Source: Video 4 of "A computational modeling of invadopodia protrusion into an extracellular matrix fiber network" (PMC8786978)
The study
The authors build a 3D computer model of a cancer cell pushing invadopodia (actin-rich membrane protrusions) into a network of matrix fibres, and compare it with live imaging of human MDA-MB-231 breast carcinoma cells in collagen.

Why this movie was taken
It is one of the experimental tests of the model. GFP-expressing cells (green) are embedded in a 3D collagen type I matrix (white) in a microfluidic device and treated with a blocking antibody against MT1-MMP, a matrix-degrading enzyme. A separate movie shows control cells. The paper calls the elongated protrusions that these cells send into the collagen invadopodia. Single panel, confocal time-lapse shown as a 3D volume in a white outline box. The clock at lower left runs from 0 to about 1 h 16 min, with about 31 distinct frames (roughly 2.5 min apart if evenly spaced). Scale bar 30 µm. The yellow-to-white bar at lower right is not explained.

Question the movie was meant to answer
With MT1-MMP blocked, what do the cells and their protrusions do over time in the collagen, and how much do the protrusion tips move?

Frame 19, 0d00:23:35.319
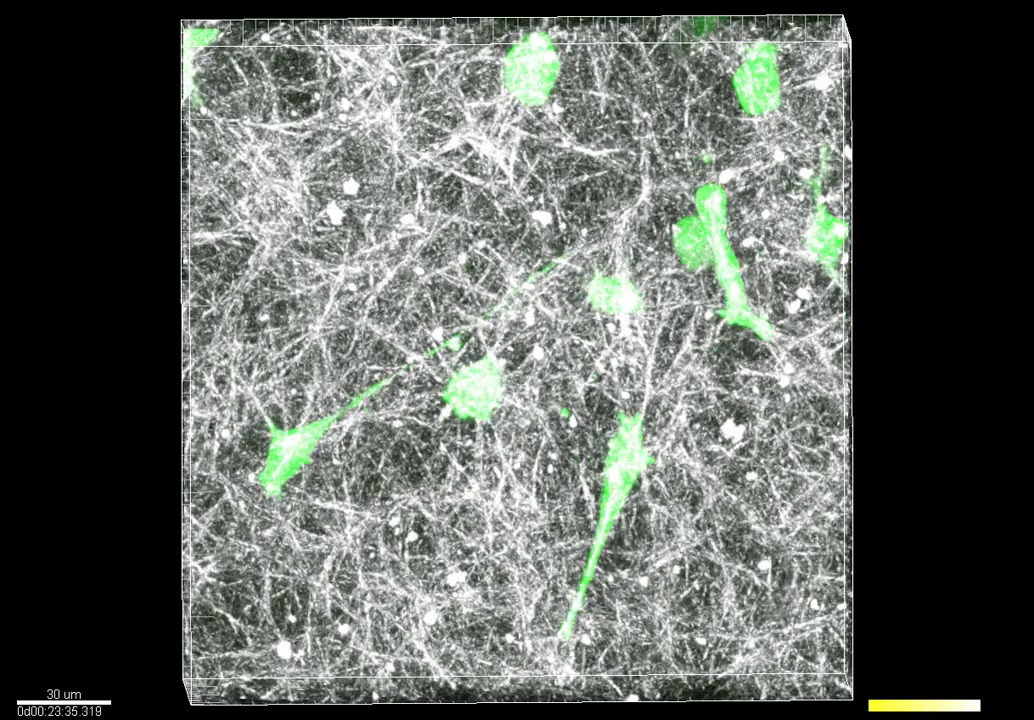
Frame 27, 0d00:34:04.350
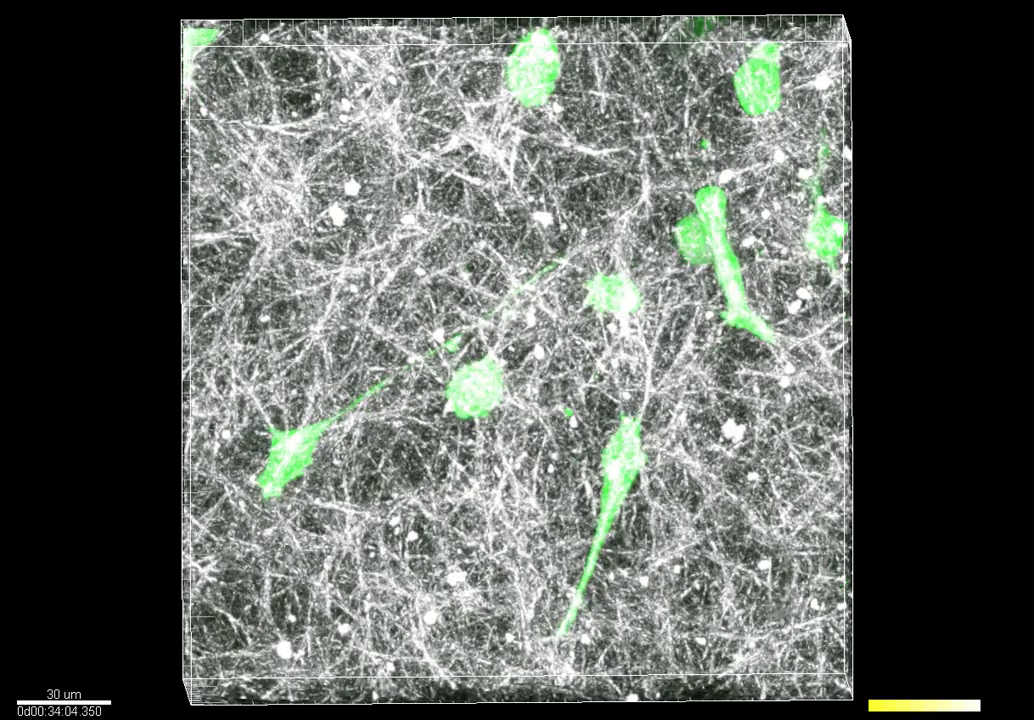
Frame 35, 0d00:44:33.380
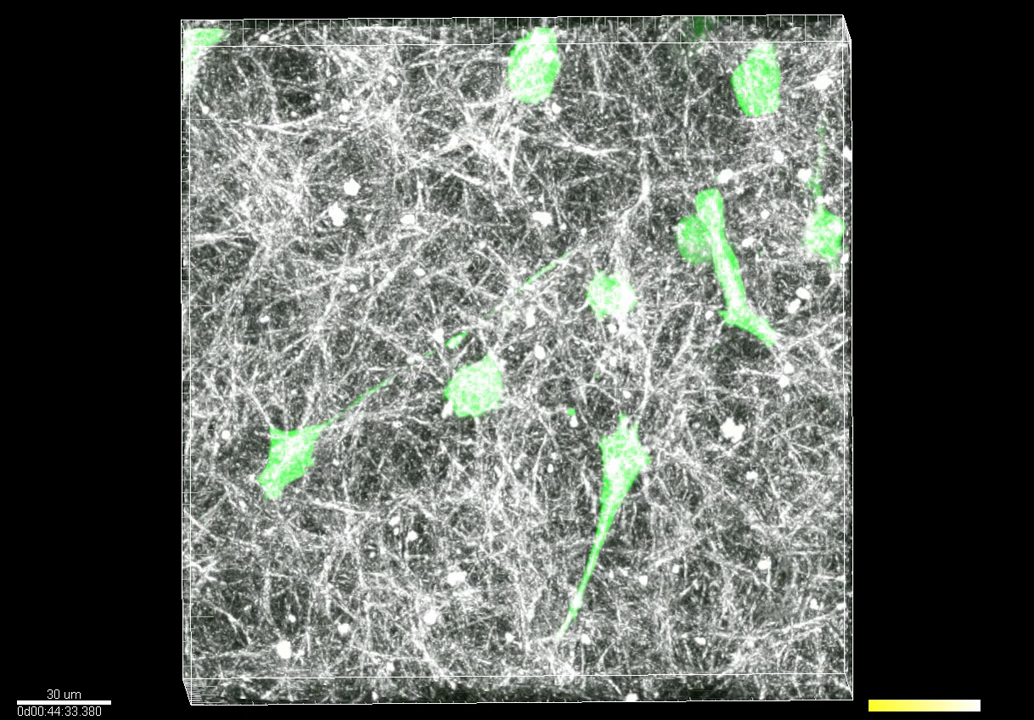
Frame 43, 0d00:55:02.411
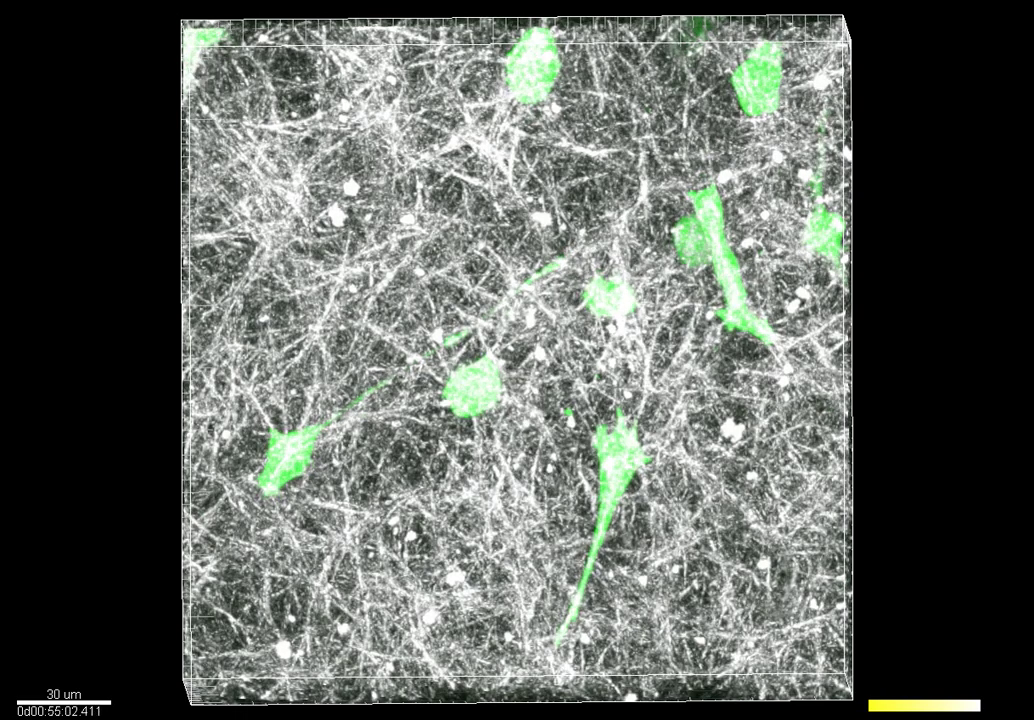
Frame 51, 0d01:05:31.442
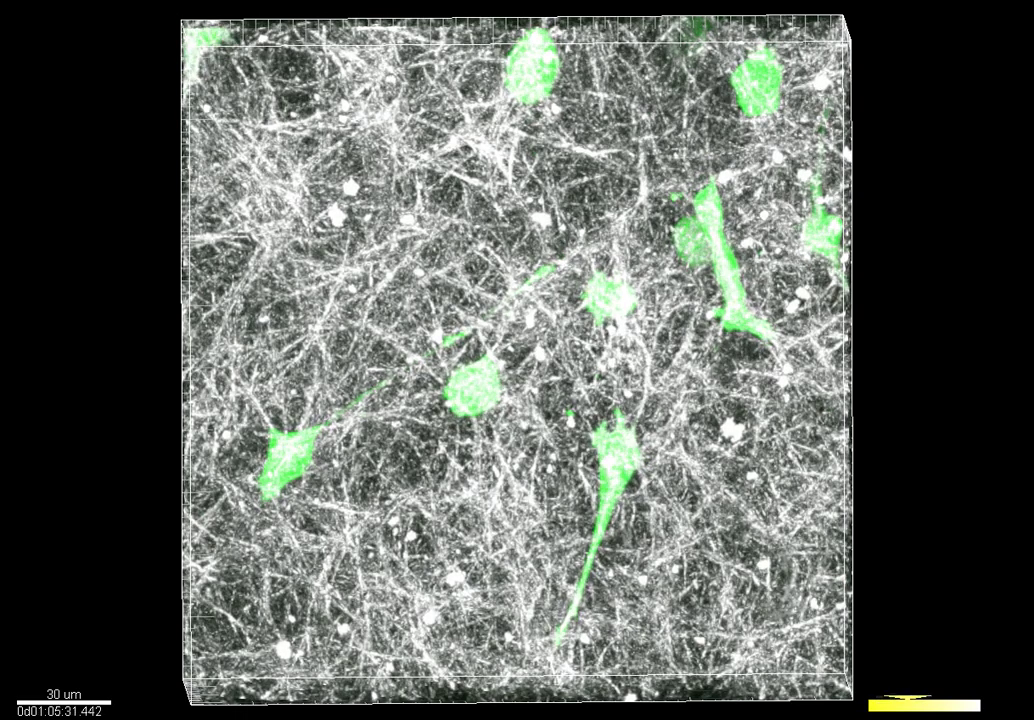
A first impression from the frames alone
The distal part of the process swells, then shrinks back along the process, while its base stays faint. Seen: the far segment thickens into a lens at about 47–57 min while the proximal part is broken and faint. Then the far segment thins and its bright part recedes, leaving a dim trace. The whole process spans several body lengths along one fibre bundle. Inference: this may be a bolus of cytoplasm moving in a very thin tube, pearling of a membrane tube under changed tension, or separated pieces. A bolus moving back should raise the signal nearer the body after it leaves the tip, and the middle segment does look longer again at about 68 min, which is suggestive only.

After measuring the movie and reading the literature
A thin cell arm swells near its tip, retracts
In one cancer cell, the far end of a very long, thin arm grew to nearly twice its width and then drew back about 8 micrometres in the last 25 minutes, much as other cell arms retract with a swollen end.

The tests that went against the finding come first. A bolus travelling the whole tube should brighten the middle segment as the tip shrinks; it does not, in green or in luma. Pearling predicts regular beads; gaps range from 2.6 to 22.6 µm. The base was not faint throughout: its green fades over 40 min and then drops fourfold in one step at a codec refresh, while its luma hardly changes. The other long process in this movie, the spindle tail, extends instead. Photobleaching, tension and actin could not be tested.

What remains is one event in 1 of 2 long processes followed. The process is about 100 µm long. It looks broken here, but Fig. 5a, apparently the same cell with dimmer collagen, shows an almost continuous strand with beads; white collagen hides dim green in the movie.

The far segment, mostly 5-6 px wide until 47 min, reaches 9-10 px (about 3 µm) at 66-68 min. Its outer edge then lies 8 µm nearer the body over 26 min, about 5 nm/s, below the paper's mean tip speed under blockade of 10.5 nm/s. Luma, which does not depend on the compressed colour, peaks in order from tip to body: s 320-335 at 52 min, 298-318 at 57-60, 280-298 at 76. The last of these rests on one time point. Surrounding collagen does not move with it, and two neighbouring cells do not dim, although the spindle does. The middle segment had its own earlier swelling, also seen in the white channel.

In the control movie, 1 of 2 long processes followed has a swelling that drifts bodyward, but its outer edge is unchanged and the swelling returns near a refresh. This is a weak resemblance, not a repeat, and neither supports nor excludes an effect of blocking MT1-MMP.

The simplest account is retraction with a swollen end, as growth cones do with retraction bulbs and fibres; nanotubes on fibres show moving bulges and elastic recoil. Shape and position are seen; detachment and contraction are inferred. The paper reports tip speeds and, in the passages read, not this shape change. What is left as new is only the setting, in one cell and a clipped, compressed rendering. Raw GFP stacks would be needed to trace the material.

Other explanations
A. Bolus travelling the whole tube to the middle segment: about 8%. Test run and failed: middle segment does not gain in green and falls in luma; s 225-262 stays flat in luma (10-19). For: local tip-to-body order of peaks, and green at s 250-275 doubles (539 to 1,158) at 63-76 min, next to the retreating swelling.

B. Passive pearling: about 7%. Spacing test: bead gaps range 2.6 to 22.6 µm, no single wavelength, and collagen overlay itself makes apparent beads. Tension was not measured, so not excluded.

C. Separate fragments or different cells: about 7%. Against: Fig. 5a strand. Continuity late in this movie is untested (no photobleaching).

D. Artefact (codec, overlay clipping, depth or focus): about 13%. For: refresh at 39-42 min, white collagen hiding green, projection without depth. Against: event evolves smoothly well after the refresh, is present in luma, and neighbouring cells are mostly stable. Depth change of the tip was not testable.

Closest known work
Nearest: PMC3705140 (passages opened). Neuronal growth cones undergo 'pull retraction': a bulb moves towards the body, or attached retraction fibres are left. Same: swollen end withdrawing. Different: 2D neurites with labelled actin and microtubules. Left as new: only the setting, one breast cancer cell process in 3D collagen.

PMC9030013 (passages opened): bulges move in nanotubes on fibres, and broken remnants retract like an elastic band. Different: tubes joining mesothelioma cells.

PMC8960877 (passages opened): filopodia in collagen buckle, coil and shorten. Different: thinner and faster.

PMC4589685 (passages opened): protrusions and MMP inhibition in 3D collagen; no bulb in the passages.

PMC7018976 (abstract opening only): theory of beaded nanotubes; not opened.

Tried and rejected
Transfer to the middle segment: no gain. Regular pearling: irregular spacing. Gel pull: tip patches move like remote patches. Global dimming: two control cells stable, though the spindle region also falls. Codec refresh as cause of the distal swelling: wrong time, and the swelling is in luma; accepted as contributing to base gaps. MT1-MMP specificity: not testable with one event and a weak control match. First spindle-tail kymograph ran off the cell; replaced by a row-by-row measure.

